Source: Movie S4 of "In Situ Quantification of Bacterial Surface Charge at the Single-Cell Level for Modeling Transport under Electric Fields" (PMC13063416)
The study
The authors film single Staphylococcus epidermidis cells, round bacteria without flagella, suspended in water between two parallel carbon electrodes about 680 µm apart. They track each cell with the field on or off and estimate its effective surface charge from its velocity.

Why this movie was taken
The paper is inconsistent about Movie S4. The main text cites it for the field-off condition after a field-on period, in stationary-phase cells; the supplementary list calls it lag-phase cells. Growth phase and field state are therefore unsure. It is a single-panel, label-free differential interference contrast (DIC) view at the channel midplane; only in-focus cells were analysed. In the paper's analysis the field lies along the vertical (Y) image axis. Frames were typically taken every 200 ms for 10–30 s. No clock or scale bar is visible in the two frames seen; the model takes a cell radius of 0.5 µm.

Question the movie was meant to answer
How do individual cells move under the condition filmed, and do cells differ from one another?

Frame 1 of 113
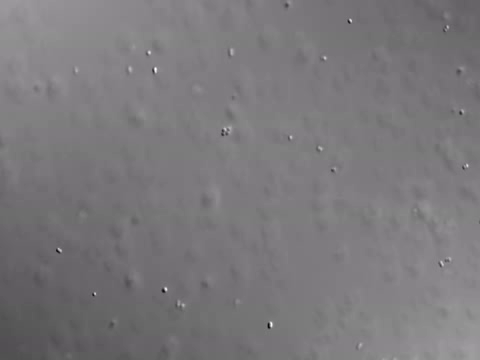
These Staphylococcus epidermidis cells are about to show how a coccus with no means of swimming moves when water and any electric field act on it. Each cell is wrapped in a thick peptidoglycan wall. In staphylococci generally, phosphates on teichoic acids and carboxyl groups outweigh the positive charges of D-alanine and other amines, leaving the surface net negative and surrounded by counterions. In a field, such a cell should drift toward the positive electrode, against viscous drag and any flow of the water itself. Without one, thermal jostling should dominate, about 1 µm per second along each axis for a 0.5 µm radius cell, plus slow settling and leftover flow.

At this moment the suspension is dilute and most cells are well separated, so neighbours should barely disturb one another. Sharp cells lie at the focal plane, while faint, blurred ones are probably cells above or below it. Besides single cocci there are short pairs and one compact cluster of at least four cells near the centre, probably sisters still joined after division in successive planes, though sticking together is possible. Drag and total charge will differ for these groups. Pairs alone do not settle the growth phase, and one still frame cannot reveal motion or field state.

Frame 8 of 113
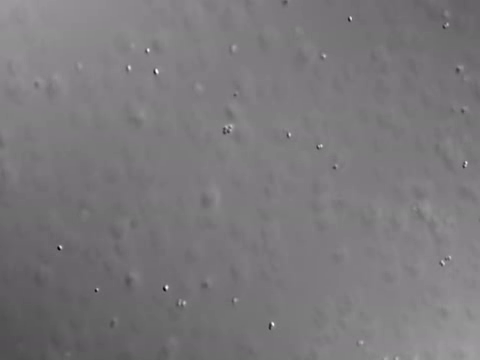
The cells are drifting together while thermal jostling scatters each one, so more than pure Brownian motion is at work. Most in-focus cocci, and the cluster near the centre, have moved roughly half a cell width toward the same side along the analysed field axis, while their sideways steps go both ways. Several blurred features stay put, probably because they sit on the chamber or optics, which argues against a moving stage. Electrophoresis could do this, but so could leftover water flow, so the field state stays open.

The cells differ: some single cocci travel further than their neighbours, and two bright, elongated bodies, possibly pairs, shift slightly the other way. Over so short a time, random kicks can explain much of that spread without differences in charge. Some cells sharpen while others blur, so they are also wandering in depth in both directions, not simply settling. One short pair near the edge also turns, as expected for an unattached body.

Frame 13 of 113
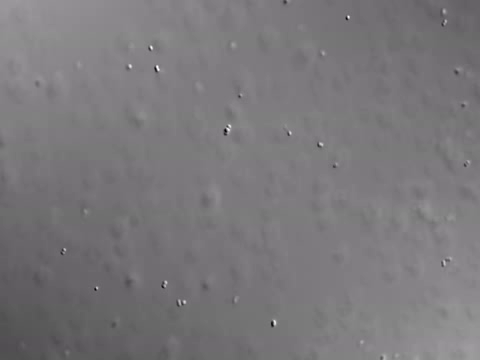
The cells are tumbling as well as drifting, because an unattached body in water takes random thermal kicks in rotation too. The cluster near the centre barely changes position, yet it turns from an open group of four or more cells into a narrower, stacked outline, probably sisters rotating behind one another. Two bodies in the lower left that looked like single cocci now show two lobes, while a pair right of centre closes into one outline. My earlier count of single cocci was therefore probably too high, since pairs seen end-on pass for one cell. That matters for charge estimates, as a pair has more surface and more drag.

Most in-focus cells still shift a fraction of a cell width toward one side along the field axis. One of the newly resolved pairs goes the opposite way, and a small coccus above the cluster moves mainly sideways. Such exceptions fit thermal motion over a weak shared drift, and do not yet require charge differences or an applied field.

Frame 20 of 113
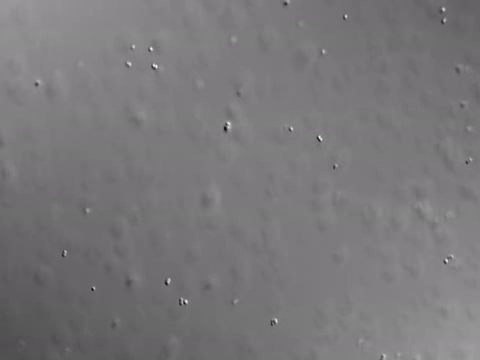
The suspension keeps a weak common drift, now seen over three successive intervals; random kicks alone would rarely bias so many cells the same way. The cluster near the centre, which barely moved before, shifts about half a cell width along with the majority. As the largest body it should diffuse least, so it is probably a fair gauge of the shared motion.

The spread around that drift stays wide. A pair right of centre, closed into one outline earlier, reopens as two joined cells and travels furthest, about one cell width. The coccus just beyond it slips slightly the other way, as does the leftmost pair, while a small coccus in the lower left moves purely sideways. Neighbours differing this much points to thermal motion, though charge differences could contribute.

A blurred cell beside the upper-left trio sharpens as the coccus above the cluster blurs, so wandering in depth continues. Electrophoresis and residual flow remain indistinguishable.

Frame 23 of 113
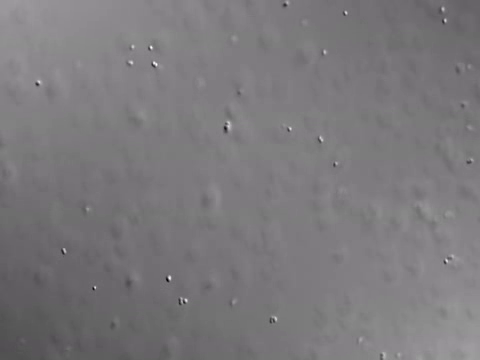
Thermal motion is reshuffling which cells move fastest. The leftmost pair and the coccus beyond the right-of-centre pair, which earlier slipped against the majority, now move with it by about half a cell width, while that pair, previously the furthest traveller, shifts slightly back. All cells pause together and then take one joint step, because earlier frames in this interval repeat the same image. Over a single step random kicks are at least as large as the shared drift, so this reshuffling is expected whether or not the cells differ in surface charge; only long tracks could show that.

A weak bias along the field axis persists, most clearly in a coccus near the upper edge that moves about two thirds of a cell width, but several cells hardly move. The central cluster stays put, so my earlier use of it as a gauge of the shared drift was too confident. Both pairs in the lower left also rotate, one closing into a nearly single outline. With so few distinct images, these steps give no reliable speeds.

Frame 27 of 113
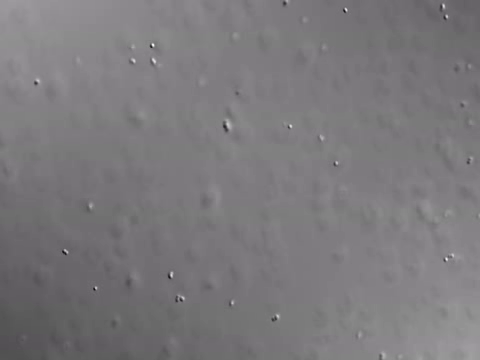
The cells keep their weak common drift, now more uniformly: about twenty in-focus bodies across the field shift a fifth to almost a full cell width the same way, and few oppose it. Its persistence favours a steady shared cause, flow or electrophoresis, over chance. The cluster near the centre also shifts slightly with the majority, after its pause.

Thermal motion still sets each path. The upper-left four drift together, but the lower two close part of the gap between them as one moves sideways, so they are probably unattached neighbours rather than a sister group. The leftmost pair in the lower left turns while slipping slightly backward, and the small coccus near it hardly moves. One cell near the upper edge and the companion in the upper-left group blur, while two lower cells sharpen, so depth wandering goes both ways.

All cells freeze together twice, which independent Brownian motion cannot do; repeated frames are likely, so displacement per frame would misstate speed and charge.

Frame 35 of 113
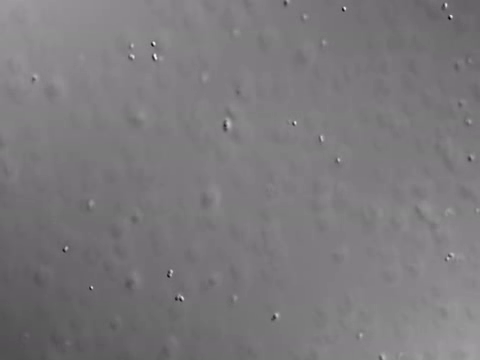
The cells keep their weak common drift, and it now shows outside the focal plane too. Several faint, defocused bodies along the upper edge and beside the upper-left four shift by roughly half a cell width or more with the majority, so they are probably suspended cells, while the broad stationary smudges are not. A cause acting over some depth fits either flow or electrophoresis.

Thermal motion again separates neighbours. In the upper-left four, the lower two climb toward the upper two but move apart sideways, undoing their earlier approach, so there is no sign of attraction or attachment. The right-of-centre coccus moves diagonally about one cell width, and the small lower-left coccus goes almost purely sideways.

The central cluster barely moves. Large size should dampen its random steps, but drag alone should not stop it being carried by flow, nor strongly slow electrophoresis at similar surface charge density. Its lag may reflect lower charge, settling or local flow; a weak attachment is harder to reconcile with its turning.

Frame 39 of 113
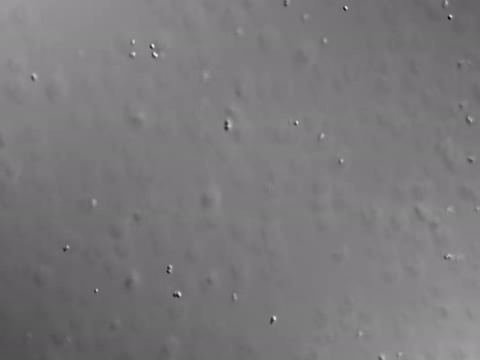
The cells keep their weak drift along the field axis, but it is less uniform than before because thermal steps again rival it. The two pairs in the lower left lead, each moving nearly a cell width with the majority while holding roughly the same spacing, whereas a bright elongated body farther along, possibly another pair, moves the opposite way. Being a pair therefore does not make a body consistently faster; similar local flow or chance could explain the two leaders. The small lower-left coccus is displaced about a cell width, mostly sideways and slightly against the drift, and the central cluster only shifts slightly sideways.

In the upper-left four, one right-hand cell moves backward toward its advancing neighbour while the left-hand cells separate, further evidence of independent wandering. The faint left-hand member sharpens as a cell near the right edge blurs, so depth wandering persists. The motion arrives in just two joint steps, probably from repeated frames, and cannot separate electrophoresis from flow.

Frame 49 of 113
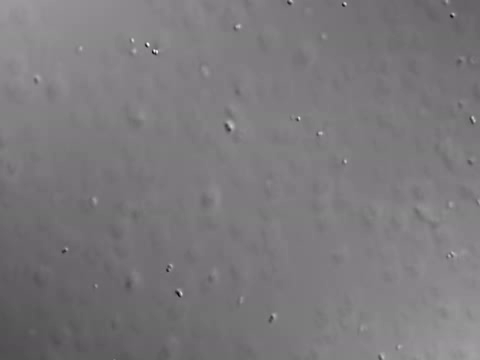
The cells keep their weak common drift, and its strength may vary with depth. Several faint, defocused bodies above the cluster and toward the right edge move about a full cell width with the majority, while many sharp cells move half a width or less. Flow that differs between depths, either leftover or driven by charge on the chamber walls, could do this more easily than uniform electrophoresis, but defocus makes these positions less certain and few bodies are involved.

Exceptions remain. The cell nearest the left edge, the leftmost lower pair and the central cluster slip slightly backward, and a faint body beyond the lower-left pairs moves about a cell width sideways and half a width back. The bright elongated body farther along, which went against the majority before, now edges forward, so its opposition did not last. Slips of this size are within thermal scatter, though depth, settling or charge are not excluded.

The lower right member of the upper-left four turns and shows two lobes, so that group probably holds at least five cells. Two faint bodies near the upper edge sharpen while the group's lower left member blurs, so wandering in depth continues.

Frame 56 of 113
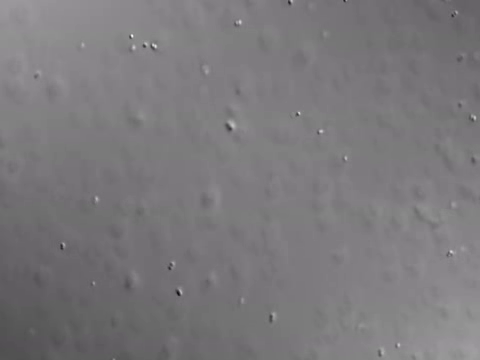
The cells keep their shared drift along the field axis, and almost none now oppose it. Three of the upper-left four, the first coccus right of the cluster and the cell nearest the upper edge advance most of a cell width. The cell nearest the left edge and the leftmost lower pair, which had slipped backward, now move as far with the majority. Such reversals suit thermal kicks over a steady drift better than a fixed difference in surface charge.

The defocused bodies no longer lead: several toward the right edge move half a width or less along this axis. This weakens my earlier suggestion that drift varies with depth.

Pairs keep tumbling. The leftmost pair swings round, a body near the upper right corner opens into two lobes, and the elongated body beyond the lower pairs turns nearly in place. Two cocci in the lower left sharpen as a faint body near the lower edge fades, so depth wandering persists. Flow and electrophoresis remain indistinguishable.

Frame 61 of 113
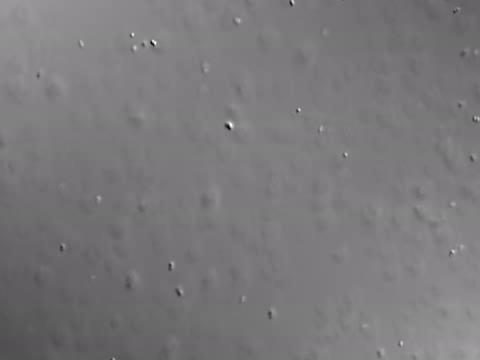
The cells keep their weak common drift, but thermal motion again decides which ones express it. Cocci right of the cluster and the rightmost body of the upper-left group advance over half a cell width, while the two lower-left pairs that once led now stall, one closing its outline as it turns. The leftmost pair slips slightly backward. The small coccus among them moves farthest, about a cell width, while losing focus; so a uniformly slow local current cannot explain the stalls, though depth differences might.

The elongated body beyond those pairs now advances with the majority, so its one clear backward step earlier was probably chance. The central cluster is the more consistent laggard: it turns into a compact, sharper outline with almost no net displacement. Its unusual size, charge or local flow could contribute, but none is separable here. A faint cell left of the upper-left group sharpens, so depth exchange runs both ways. Flow and electrophoresis remain unresolved.

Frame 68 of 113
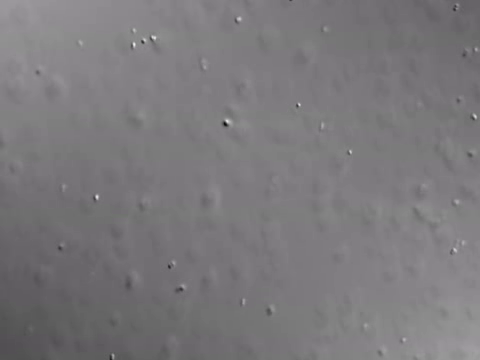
The cells keep drifting along the field axis, and the central cluster now goes with them. It advances about half a single-cell width, close to the typical step, so I was too quick to call it a consistent laggard. A multicellular body matching single cocci is no surprise: flow carries all sizes alike, and electrophoretic speed depends little on size at similar surface charge density, so neither cause is singled out.

The first coccus right of the cluster leads again by about a cell width, which could hint at a lasting difference or be chance. The next coccus beyond its neighbour goes mostly sideways, and a small one beyond the lower-left pairs steps against the drift while sharpening. The leftmost pair barely moves. Both lower-left pairs turn, one reopening into two lobes, so the earlier closing was rotation. The lower left member of the upper-left group comes into focus as the cell to its left fades, so depth wandering continues.

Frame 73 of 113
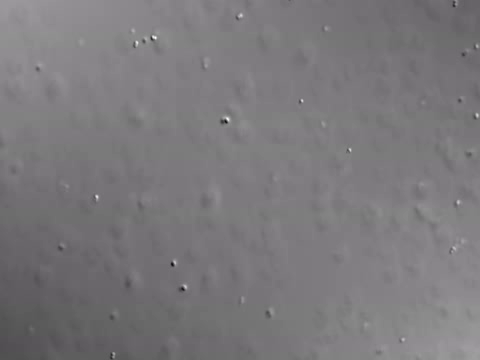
The cells keep their weak common drift, though many barely express it this time. The central cluster advances about half a single-cell width for a second interval while turning from a compact outline to at least two lobes, so it is rotating freely as it travels.

The first coccus right of the cluster leads again by about a cell width, with a sideways component, while its next sharp neighbour moves much less. Its repeated lead strengthens the hint of a lasting difference, perhaps in charge or depth, although picking out the fastest of many random walkers favours such runs. Conversely, the elongated body beyond the lower-left pairs slips about a third of a cell width backward, its second clear backward step in the movie so far; chance, settling or local flow could each produce that.

Both lower-left pairs close their outlines as they turn, and the leftmost pair fades while a cell near the lower edge sharpens, so tumbling and depth wandering continue.

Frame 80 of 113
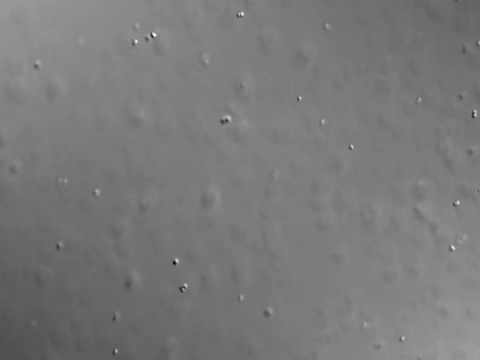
The cells keep their weak common drift along the field axis, but thermal motion again changes which ones lead. The first coccus right of the cluster, ahead in the two previous intervals, moves only about half a cell width with a sideways step, while its next sharp neighbour travels slightly further. Over so few distinct images thermal kicks alone can cause such a change, so my hint of a lasting difference is neither confirmed nor removed. The elongated body beyond the lower-left pairs turns with almost no net travel, no longer slipping back.

A small body in the lower left moves about a cell width, among the farthest, and gradually blurs. Several bodies near the right edge barely advance, and the cluster nearly stalls while its lobes separate further, so its last two steps do not establish a steady speed.

The lower of the two lower-left pairs reopens into two lobes with almost no net travel, and the bright cell near the upper edge opens into two, so tumbling continues independently of drift. A faint body above the cluster sharpens, showing continued wandering in depth. Electrophoresis and flow remain unresolved.

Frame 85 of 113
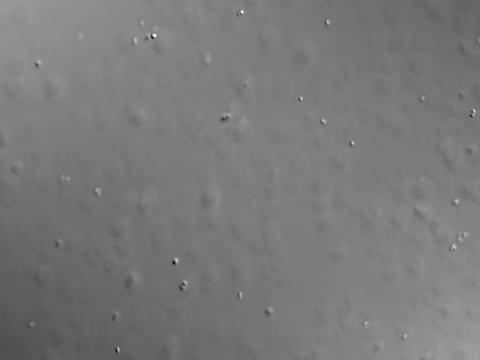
The cells keep their weak drift along the field axis, and who leads changes again, as expected if thermal kicks rival a shared bias. The first coccus right of the cluster, a repeated leader earlier, now advances hardly at all and shifts only slightly sideways; over just two image steps that stall lies within thermal scatter and says little about its charge. The third coccus beyond the cluster and one near the upper edge move furthest, over half a cell width. The cluster, nearly stalled before, advances about half a single-cell width while its outline dims, probably as it turns or shifts in depth.

In the upper-left group, the bright right-hand body slips slightly backward as the faint upper cell moves forward and sideways, so these remain independent neighbours. The lower of the two lower-left pairs swings more upright as it drifts. A faint body near the right edge sharpens into at least two lobes while the upper-left group's left-hand member fades, so depth wandering still runs both ways. Flow and electrophoresis remain unresolved.

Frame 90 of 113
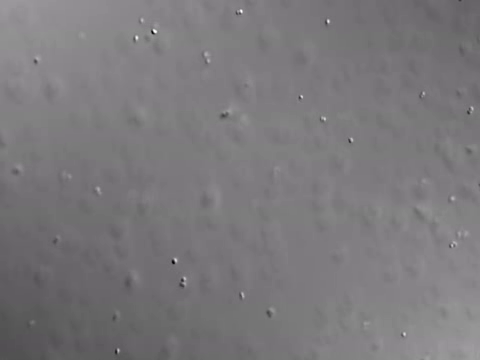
The cells keep their weak common drift along the field axis, and thermal motion again changes its leader. The bright right-hand body of the upper-left group, which slipped backward in the last interval, now advances most of a cell width and pulls away from the blurred companion beside it, so the two were probably neighbours rather than joined sisters. The central cluster advances about half a single-cell width.

The drift is uneven across the field. Most bodies near the lower edge barely advance, and a few, including the elongated body beyond the lower-left pairs, slip slightly back. Spatially varying flow could produce this more readily than a uniform field acting on similar cells, but lower-edge cells have joined the drift before, so chance remains possible.

A faint body above the cluster resolves into two lobes, probably a pair rising or sinking into focus while turning. The lower of the two lower-left pairs swings nearly upright, continuing its rotation, as a body near the right edge fades. The cause of the drift remains unresolved.

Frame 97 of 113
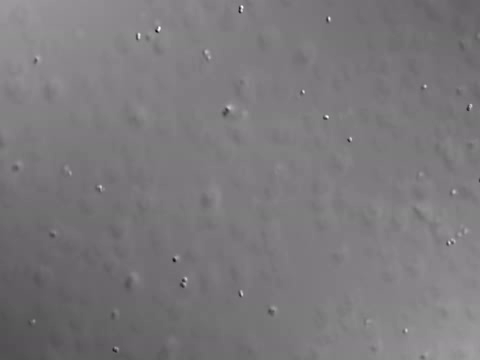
The cells keep their common drift along the field axis, and almost all in-focus bodies now share it. Lower-edge bodies that stalled or slipped back last time advance by up to about half a cell width, the elongated body beyond the lower-left pairs included, so that stall is weak evidence for lasting slow flow there.

Thermal kicks still spread the steps widely. A body near the right edge moves farthest, well over a cell width, as its two-lobed outline closes, and two others on that side go about a cell width. Yet a neighbouring pair there moves only half as far, the third coccus beyond the cluster barely advances, and the lower of the two lower-left pairs stays put, so neither region nor pairing alone predicts speed.

The central cluster advances about half a single-cell width while turning more upright, and the pair nearest the upper edge swings to lie along the drift. The faint upper cell of the upper-left group fades from view, probably by leaving focus. Electrophoresis and flow remain unresolved.

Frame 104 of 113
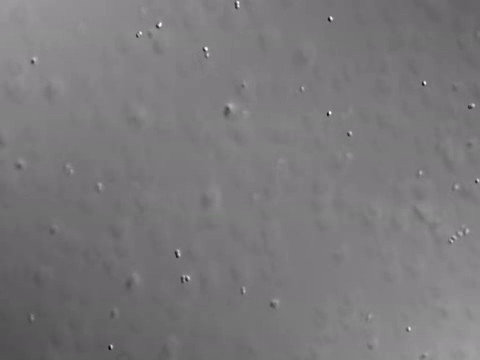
The cells keep their weak common drift, while pairs tumble without a shared orientation, as expected if thermal kicks rather than the field or shear turn them. The lower of the two lower-left pairs swings progressively from lying along the drift axis to lying across it, just as its neighbour opens into two lobes lying along that axis. A pair near the right edge also turns crosswise. A strong field-aligning torque should orient similar pairs alike; none is evident, though a weak field could leave them tumbling.

Travel reshuffles again: the third coccus beyond the cluster, nearly stalled last interval, now advances about a cell width, while the cluster, recently moving steadily, barely advances. The cell nearest the left edge slips sideways and slightly back. Reversals like these argue against reading individual charge from one short step.

A faint body appears below the third coccus and another near the right edge sharpens as its neighbour fades, so depth wandering continues. Electrophoresis and flow remain unresolved.

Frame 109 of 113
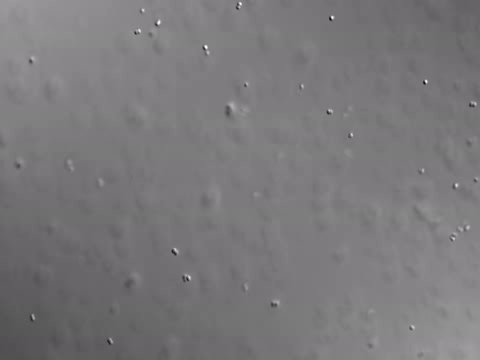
The cells keep their weak common drift while rotation reopens pairs that had closed into single outlines. The in-focus body at the lower edge on the left, compact at the start of the interval, lengthens into a pair as it advances about a cell width, among the longest steps here. The second coccus beyond the cluster, recognised early on as a pair, opens again, as does the elongated body beyond the lower-left pairs. A pair seen end-on therefore passes for one coccus at intervals, while always carrying the surface and drag of two cells, so a count from any single image understates pairs.

Thermal kicks reverse individual fortunes again: the third coccus beyond the cluster, which led last interval, slips about a third of a cell width backward, while its two nearer neighbours advance. The cluster stalls for a second interval. The upper of the lower-left pairs moves diagonally as it turns, and the lower one narrows with almost no travel.

A faint body above the upper-left group sharpens while several in the lower left fade, so depth wandering continues. Flow and electrophoresis remain unresolved.

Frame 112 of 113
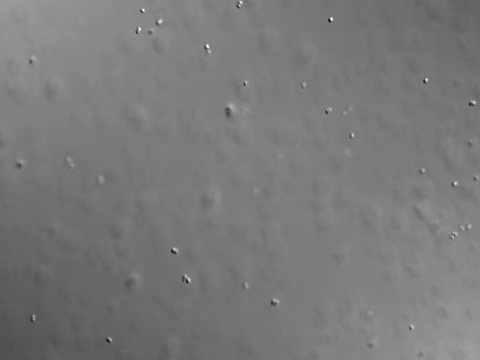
The cells make one last joint step, and thermal motion shapes it more than the shared drift does. If that step is one 200 ms interval, free diffusion predicts about 0.4 µm along each axis. In-focus bodies typically move about 0.3 µm sideways and 0.5 µm along the field axis, taking the magnification of the paper's movie that carries a scale bar, and only about six in ten go with the drift. Bodies near the right edge mostly advance along the field axis, while a faint one below the cluster moves over half its apparent width, among the furthest. The bright body near the upper edge and the third coccus beyond the cluster slip slightly back, and the cluster stalls again. The body at the lower edge on the left, a leader last interval, hardly moves.

Rotation continues: the upper of the lower-left cells stays compact, the lower pair swings diagonally, and the elongated body beyond them closes its outline.

Over the movie, the cells combine a weak shared drift with large individual scatter. Single steps cannot reveal lasting charge differences, and nothing separates electrophoresis from residual flow; long tracks with field-on and field-off controls are needed.

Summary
These staphylococci lack flagella, so their motion comes from thermal kicks, water flow and any electrical force on their charged, hydrated walls. From frame 1 to frame 112, nearly all traceable cells drift the same way along the analysed field axis, mostly by three to nine apparent cell widths (median about six). The movie holds 47 distinct images, the rest being repeats, so it spans about 9 s if images were 200 ms apart. With the magnification of the paper's movie that carries a scale bar, the drift is then about 1.3 µm/s, and the sideways scatter gives a diffusion coefficient of 0.3–0.4 µm²/s, close to the 0.43 expected for a 0.5 µm radius cell, which supports both assumptions. The drift never decays or reverses; if anything it is slightly faster after frame 61. In a single step thermal kicks are larger than the drift, and about one step in four goes backward. Pairs and the central cluster tumble throughout: the cluster is open at frame 1, compact at 61 and elongated at 85. Cells wander in and out of focus in both directions, so settling does not dominate. No division or lasting new attachment is evident.

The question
Partly answered. Individual cells combine directed drift with thermal scatter, and they do differ. The first coccus right of the cluster travels about nine apparent cell widths, the third about six and the cluster about four. Sideways, the spread among cells is what diffusion alone predicts; along the field axis it is larger (p about 0.004, 26 bodies), as if drift speeds differ by roughly a quarter of the mean. Charge could cause this, but local flow, depth and body size also vary, and the first and second halves of individual tracks agree only weakly. The steady drift could be electrophoresis or sustained flow, including flow driven by the chamber walls. The paper's field-free baseline movie has almost no drift along this axis but does drift sideways, so leftover flow occurs in the setup. The two other movies cited with the growth-phase experiments drift the same way as this one, roughly two and three times faster. That fits the supplementary listing of this movie in a growth-phase series, but does not prove field state or growth phase.

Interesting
First, the cluster keeps its cells together while tumbling (frames 1–112), as do several pairs. They are probably sisters whose shared wall has not been fully cut. In S. epidermidis the autolysin AtlE helps split the septum between daughters, and staphylococcal mutants lacking such autolysins form large clusters [PMC2837410]. I am moderately sure of lasting attachment, less of its cause. Membrane and wall stains, gentle sonication and an atlE mutant could test it.

Second, most traced cells also end displaced sideways to the same side, by roughly one apparent cell width, with a few exceptions near the left and right edges. Flow across the field axis could contribute. The faster-drifting growth-phase movies show little sideways drift, which makes a simple tilt of the camera less likely, unless the alignment changed between recordings. My confidence is low. Tracking neutral beads at several depths, field on and off, would test it.

Third, neighbours in the upper-left group come close around frames 61–85 and are further apart at 112. Like-charged walls in water may prevent contact, but depth separation is equally possible. My confidence is low. Three-dimensional tracking at different salt concentrations would test it.

